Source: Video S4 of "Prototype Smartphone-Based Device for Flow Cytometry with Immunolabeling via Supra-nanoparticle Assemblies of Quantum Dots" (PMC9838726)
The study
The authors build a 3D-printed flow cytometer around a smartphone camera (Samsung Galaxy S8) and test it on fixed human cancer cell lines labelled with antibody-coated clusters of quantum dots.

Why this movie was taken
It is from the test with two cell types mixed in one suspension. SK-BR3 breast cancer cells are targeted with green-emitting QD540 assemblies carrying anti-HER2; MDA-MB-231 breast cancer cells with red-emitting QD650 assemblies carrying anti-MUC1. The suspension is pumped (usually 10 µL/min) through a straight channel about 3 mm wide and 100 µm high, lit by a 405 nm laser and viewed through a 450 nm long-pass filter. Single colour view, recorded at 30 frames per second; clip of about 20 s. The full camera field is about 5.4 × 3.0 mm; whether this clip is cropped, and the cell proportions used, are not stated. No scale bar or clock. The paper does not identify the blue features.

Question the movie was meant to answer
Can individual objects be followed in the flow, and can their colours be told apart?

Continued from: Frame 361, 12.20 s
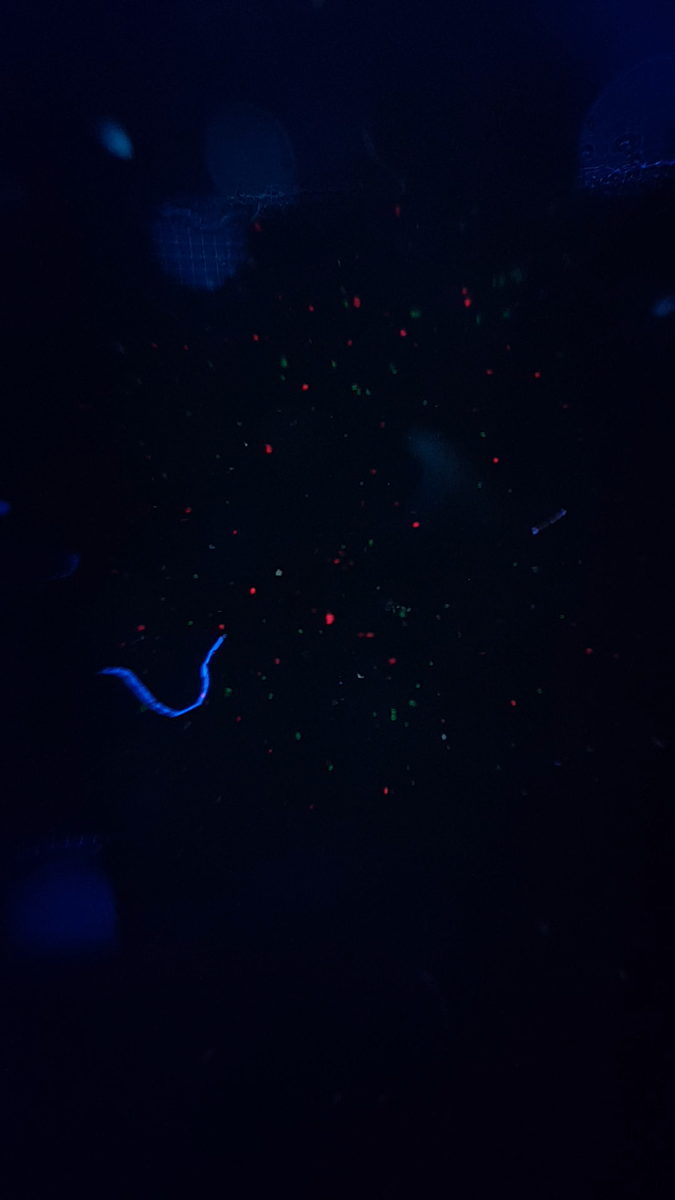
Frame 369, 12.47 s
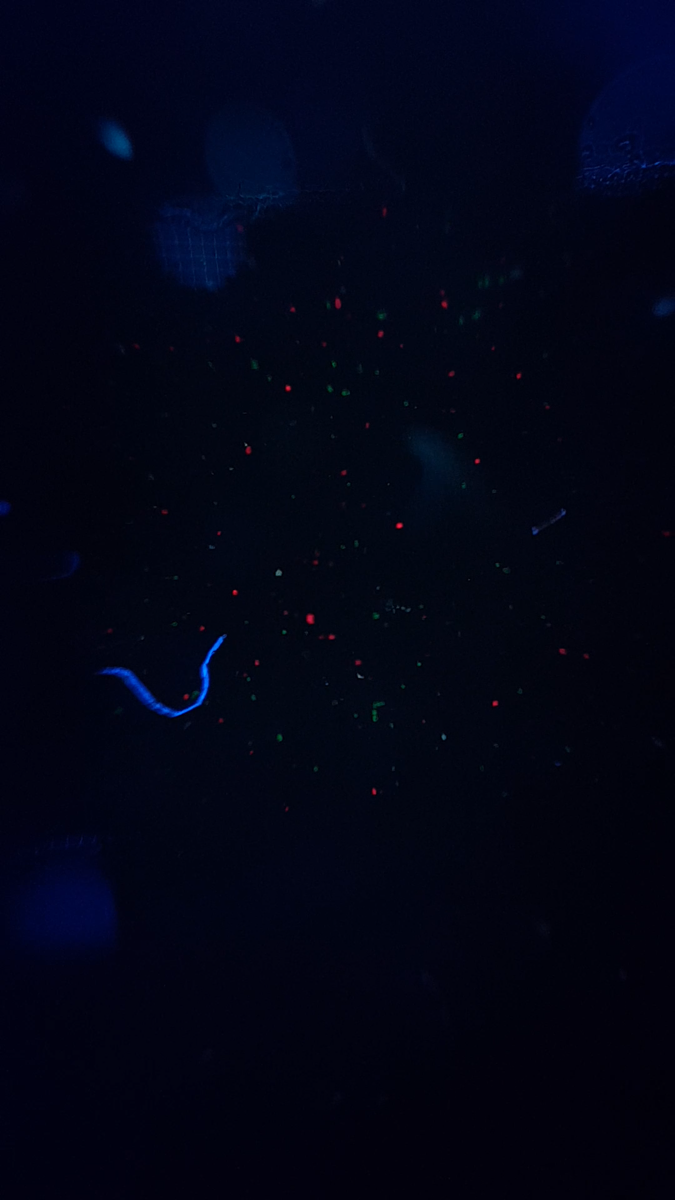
The flow carries labelled objects past the fixed features without visible delay, answering the question left open. If this is the full field, the QD540 object emerges from the pale chain at about 0.44 mm/s, and both QD650 objects at the fibre continue at roughly 0.3 mm/s, so nothing suggests that either structure snares them. The largest QD650 object holds about 0.32 mm/s, with no sign of another pump dip.

The close QD650 pair keeps up about 0.6 mm/s and roughly halves its lead distance to that large object. Its path lies to one side, so it should pass alongside.

A faster QD540 object, at about 0.5 mm/s, has caught a slower one near 0.3 mm/s, and their signals now almost touch in an angled, clump-like shape. Having approached at different speeds, they were separate beforehand and probably lie at different depths; whether they now stick or pass needs later frames. Another QD650 object has just reached the small fixed pale particle.

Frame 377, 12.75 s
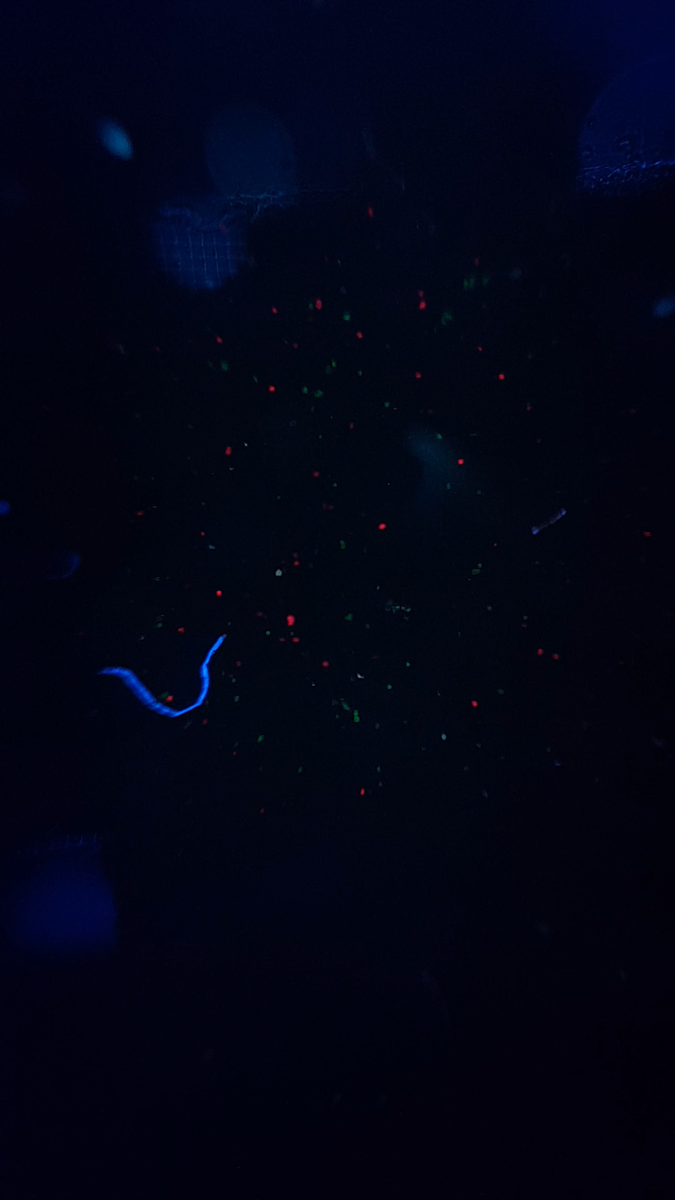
Shear settles another contact question: the QD540 objects that had closed into an angled clump have passed, not stuck. If this is the full field, the faster one runs at about 0.55 mm/s and the slower at about 0.32, so the faster emerges ahead, leaving roughly 75 µm between their centres. They probably lie at different depths, making the clump a brief overlap that a single frame could have counted as one object.

The close QD650 pair has drawn level with the largest QD650 object, moving at about 0.56 mm/s against its 0.31, and rides about 85 µm to its side without visibly altering its pace. The pair's own spacing opens from about 50 to 60 µm as the leader draws ahead. Having met as separate objects, its members now seem to be drifting apart, which argues against rigidly linked clumps.

The QD650 object that had reached the small fixed pale particle is carried clear of it at about 0.3 mm/s, so it was not caught. The tracked objects show no shared slowdown, so the pump flow looks steady over this interval.

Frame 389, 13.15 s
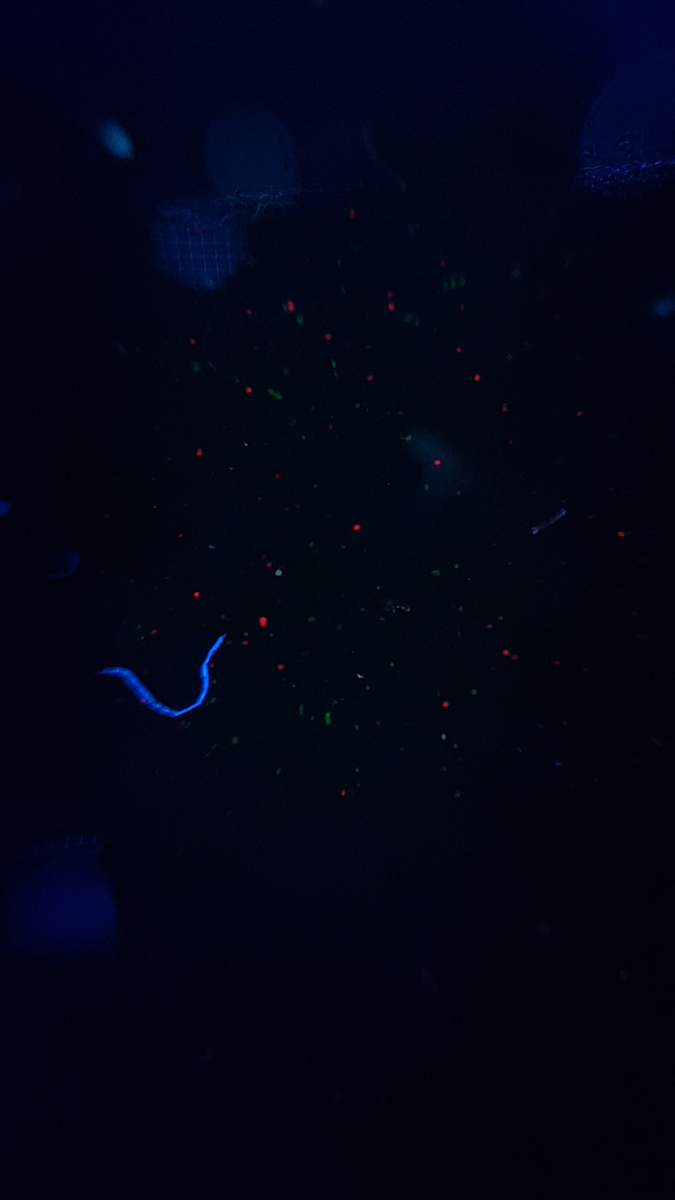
Laminar flow now brings same-label objects together: a QD540 object at about 0.45 mm/s, if this is the full field, closes a roughly 65 µm gap on a slower one near 0.35. Their signals merge into one elongated body. The rear one is probably itself the two QD540 objects that had just bunched behind this leader. The approach is steady, so front and rear arrived separately; whether they touch or only overlap at different depths is still open. Two QD650 objects are converging too, their spacing falling from about 75 to 45 µm. In a single frame, either pair could be scored as one large cell or a clump, and the shared label gives no warning.

The QD540 objects that had just passed keep separating, from about 70 to 130 µm, supporting the call that they never stuck. The close QD650 pair has moved ahead of the largest QD650 object and nears the fibre's tip, its spacing now nearly 70 µm, so its members were not bound. The largest object itself holds about 0.31 mm/s. Neither encounter leaves any visible trace on its pace, and shared speed changes stay within about a tenth.

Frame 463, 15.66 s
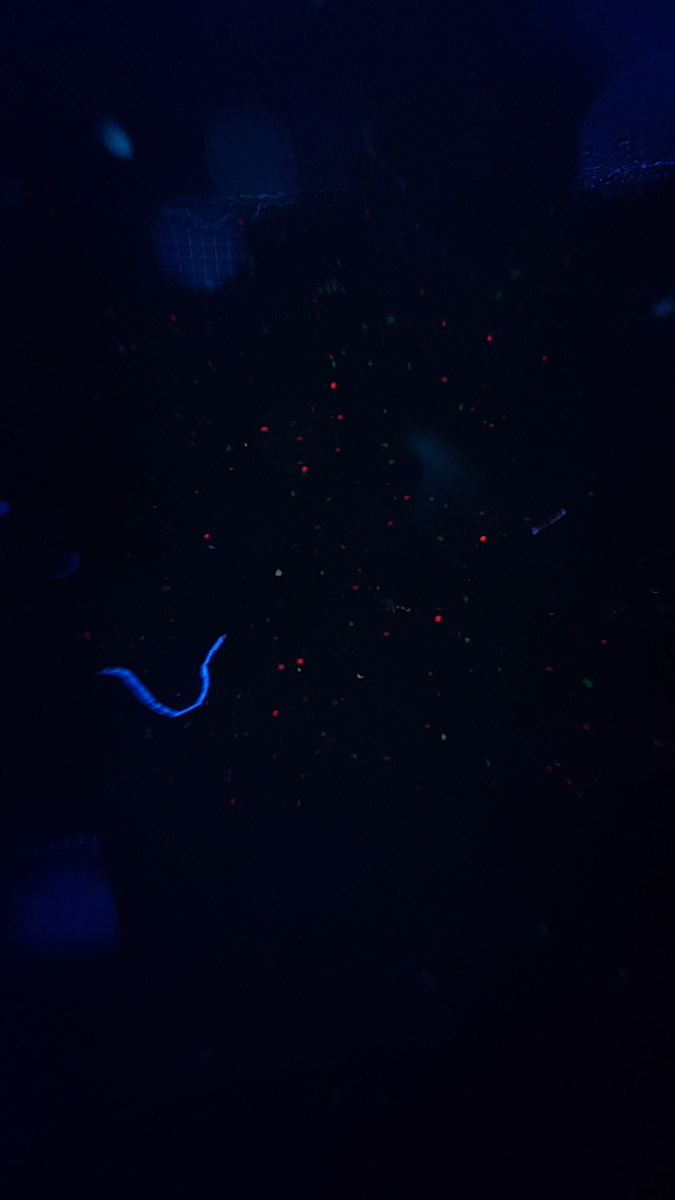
Laminar flow resolves both encounters left open in the last note. The converging QD650 objects merge into one outline, then the rear one emerges ahead, with their centres about 80 µm apart. If this is the full field, they average roughly 0.41 and 0.36 mm/s, so this was a slow pass, probably between nearby depths. The elongated QD540 body catches a slower QD650 object near 13.7 s and comes apart as it passes: its leading part emerges ahead while its fainter rear part overlaps the QD650 object for longer. By about 14.4 s the two QD540 parts are some 90 µm apart, both dimming near the edge of the lit area. Their contact was therefore temporary, and the brief QD540-QD650 overlap was not a mixed cell.

The common ripple in speed continues, with a rise of nearly a fifth near 13.25 s and one of its longer dips later. From 14.81 to 15.25 s, slow and fast QD650 objects lose speed together, from about 0.23 to 0.19 and 0.54 to 0.47 mm/s, then recover. A proportional fall suits a brief drop in flow, though uneven video timing could mimic it. The fast object still overtakes two slower ones.

The largest QD650 object clears the fibre's tip undelayed and dims only near the lit area's edge, probably from weaker illumination.

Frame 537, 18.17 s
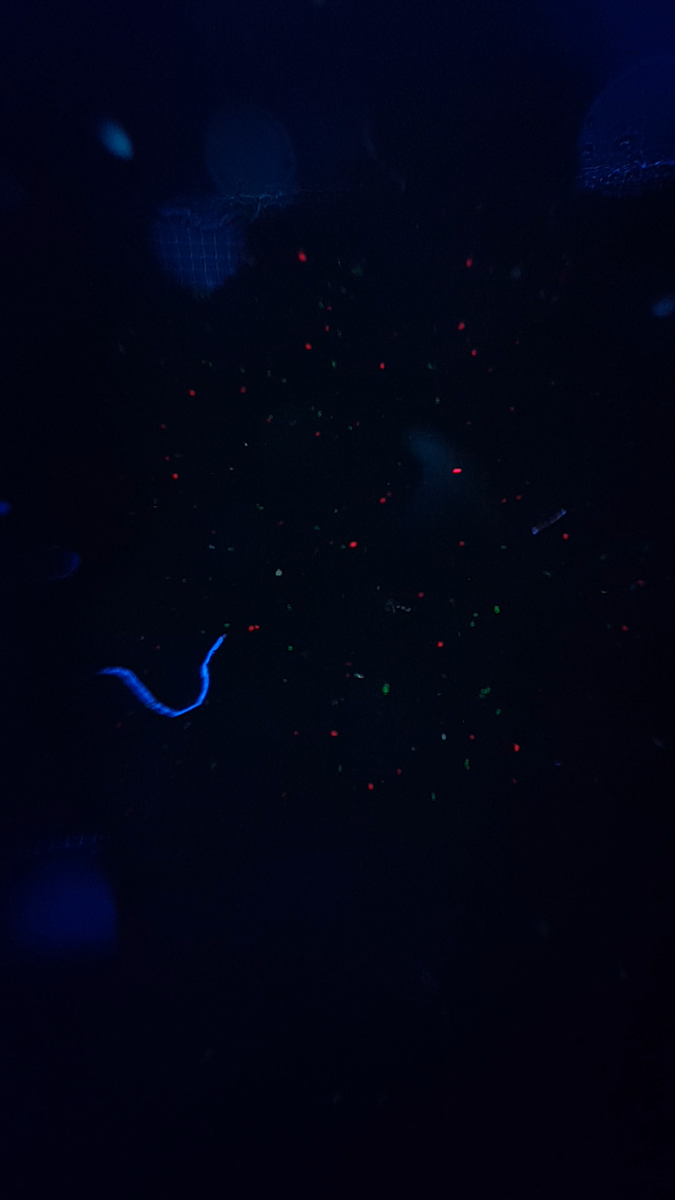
The flow again carries in cells that probably sample the fastest layer of the channel. If this is the full field, a bright QD650 object crosses to the diffuse patch at about 0.84 mm/s, matching the fastest seen before; another makes about 0.81 and a larger one holds about 0.77. At the usual 10 µL/min, wide-channel laminar flow would peak near 0.83 mm/s at mid-depth, 1.5 times the mean, so these fit paths near mid-depth. Most other cells of both labels stay near 0.3 mm/s, which on a parabolic profile means about 10 µm from a wall; one QD650 object at 0.23 mm/s would sit 7-8 µm away, about a cell's radius. Most cells therefore probably skim a surface, perhaps after settling.

The large QD650 object enters beside a QD540 object moving at about 0.6 mm/s, then pulls roughly 250 µm ahead: not a mixed doublet. At the fibre's tip, a QD650 object at about 0.52 mm/s has nearly caught another at 0.33; contact remains open. Shared speed swings continue, to about a tenth below average near 16.7 s and a tenth above near 17.9 s.

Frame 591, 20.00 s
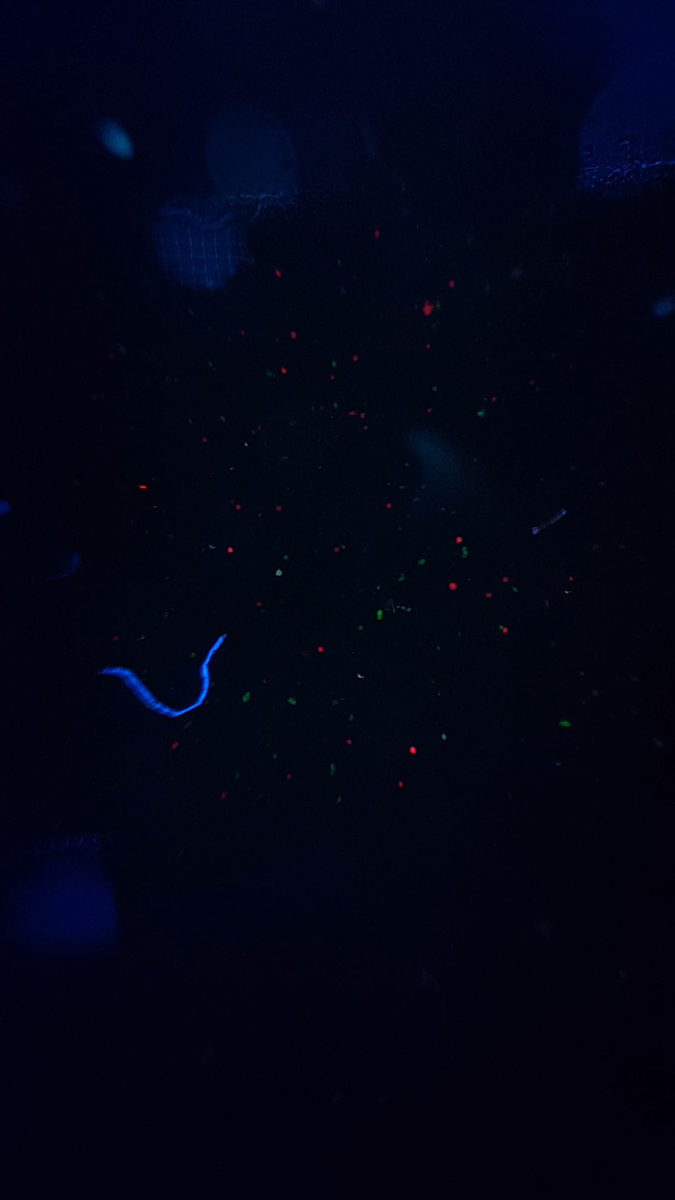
Laminar flow keeps each labelled object near its own speed to the end, and resolves the encounter at the fibre's tip: the two QD650 objects merge briefly, then the faster emerges ahead at about 0.46 mm/s against 0.33, if this is the full field. They passed rather than stuck.

The fastest QD650 object now averages about 0.77 mm/s, down from 0.84. Other cells share part of this fall, so a small easing of the flow probably contributes; it is still probably near mid-depth. It overtakes a QD650 object holding 0.36.

A QD540 cluster at about 0.48 mm/s changes orientation as it advances, probably tumbling in shear. Near the fixed pale cluster, a QD540 object at 0.29 mm/s catches one near 0.23 and they merge. Elsewhere, a QD540 object at about 0.43 draws level with a QD650 object at 0.26, ending as another mixed-looking pair whose approach shows separate origins. Whether either encounter leads to sticking is unknown. Labels remain readable, but counting needs tracks, not snapshots.

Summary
Antibody-coated quantum-dot assemblies give fixed SK-BR3 (HER2, QD540) and MDA-MB-231 (MUC1, QD650) cells distinct signals, and pumped flow carries them past the phone. Both labels are present at 0.00 s. From 2.51 s, labelled objects are seen to travel in one direction while the fibre and the brightest pale particles stay fixed. If this is the full field, both labels have a median speed near 0.3 mm/s, about half the expected mean, and a few objects reach 0.7-0.84 mm/s, both early and late. Depth in laminar flow probably sets speed more than cell type, and most cells probably ride close to a wall, perhaps after settling.

Most followed encounters are passes: a QD650 object leaves a QD540 object by 10.44 s, QD540 objects separate by 12.75 s, and QD650 objects pass at the fibre by 20.00 s. A QD540 cluster formed by 10.03 s instead travels on as one turning body. All cells share speed swings of about a tenth or more throughout, strongest near 1.5 s, with longer dips near 11.8 and 15 s; this suggests a pulsing pump or uneven video timing. Dimming near the edge probably reflects weaker illumination.

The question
The movie answers clearly for bright, well-separated objects and partly for the whole suspension. Bright moving objects fall into two label groups with a clear gap between them, and of 181 tracks lasting at least 2 s, only one was dominated by the other label for more than a tenth of its frames. The largest QD650 object can be followed from 10.03 s, past the pale chain at 11.46-11.80 s and beyond at 12.75 s. About a quarter of moving tracked objects are pale, with no clear label. Crowded groups and cells near the edge of the light are also less certain: QD540 and QD650 objects that overlapped at 13.7-14.4 s can be told apart only by following them frame by frame. Telling labels apart also doesn't prove cell identity, since no independent marker or single-label control is shown, and an object may be a clump.

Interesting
First, some QD540 objects travel as lasting, tumbling clusters (10.03-11.12 s). SK-BR3 cells might cohere, or multivalent assemblies might bridge them; I am moderately sure of shared travel and unsure of adhesion, because other close groups separated again (12.75-14.4 s). Compare clumping before and after labelling, with monovalent antibody and a nuclear dye.

Second, brightness varies widely within each label. This could reflect different HER2 or MUC1 levels, but clumping, focus, depth and illumination also contribute, so confidence in a receptor difference is low. Sort bright and dim cells, then measure receptor number and size by calibrated cytometry.

Third, most bright objects show one dominant label, although MUC1 and HER2 need not be exclusive to one line. This could mean selective binding or, if the lines were stained separately, little label transfer after mixing. I am fairly sure of the dominance, but weak second labels could be hidden. Stain each line with both assemblies, and mix stained with unstained cells, using separate spectral detection.

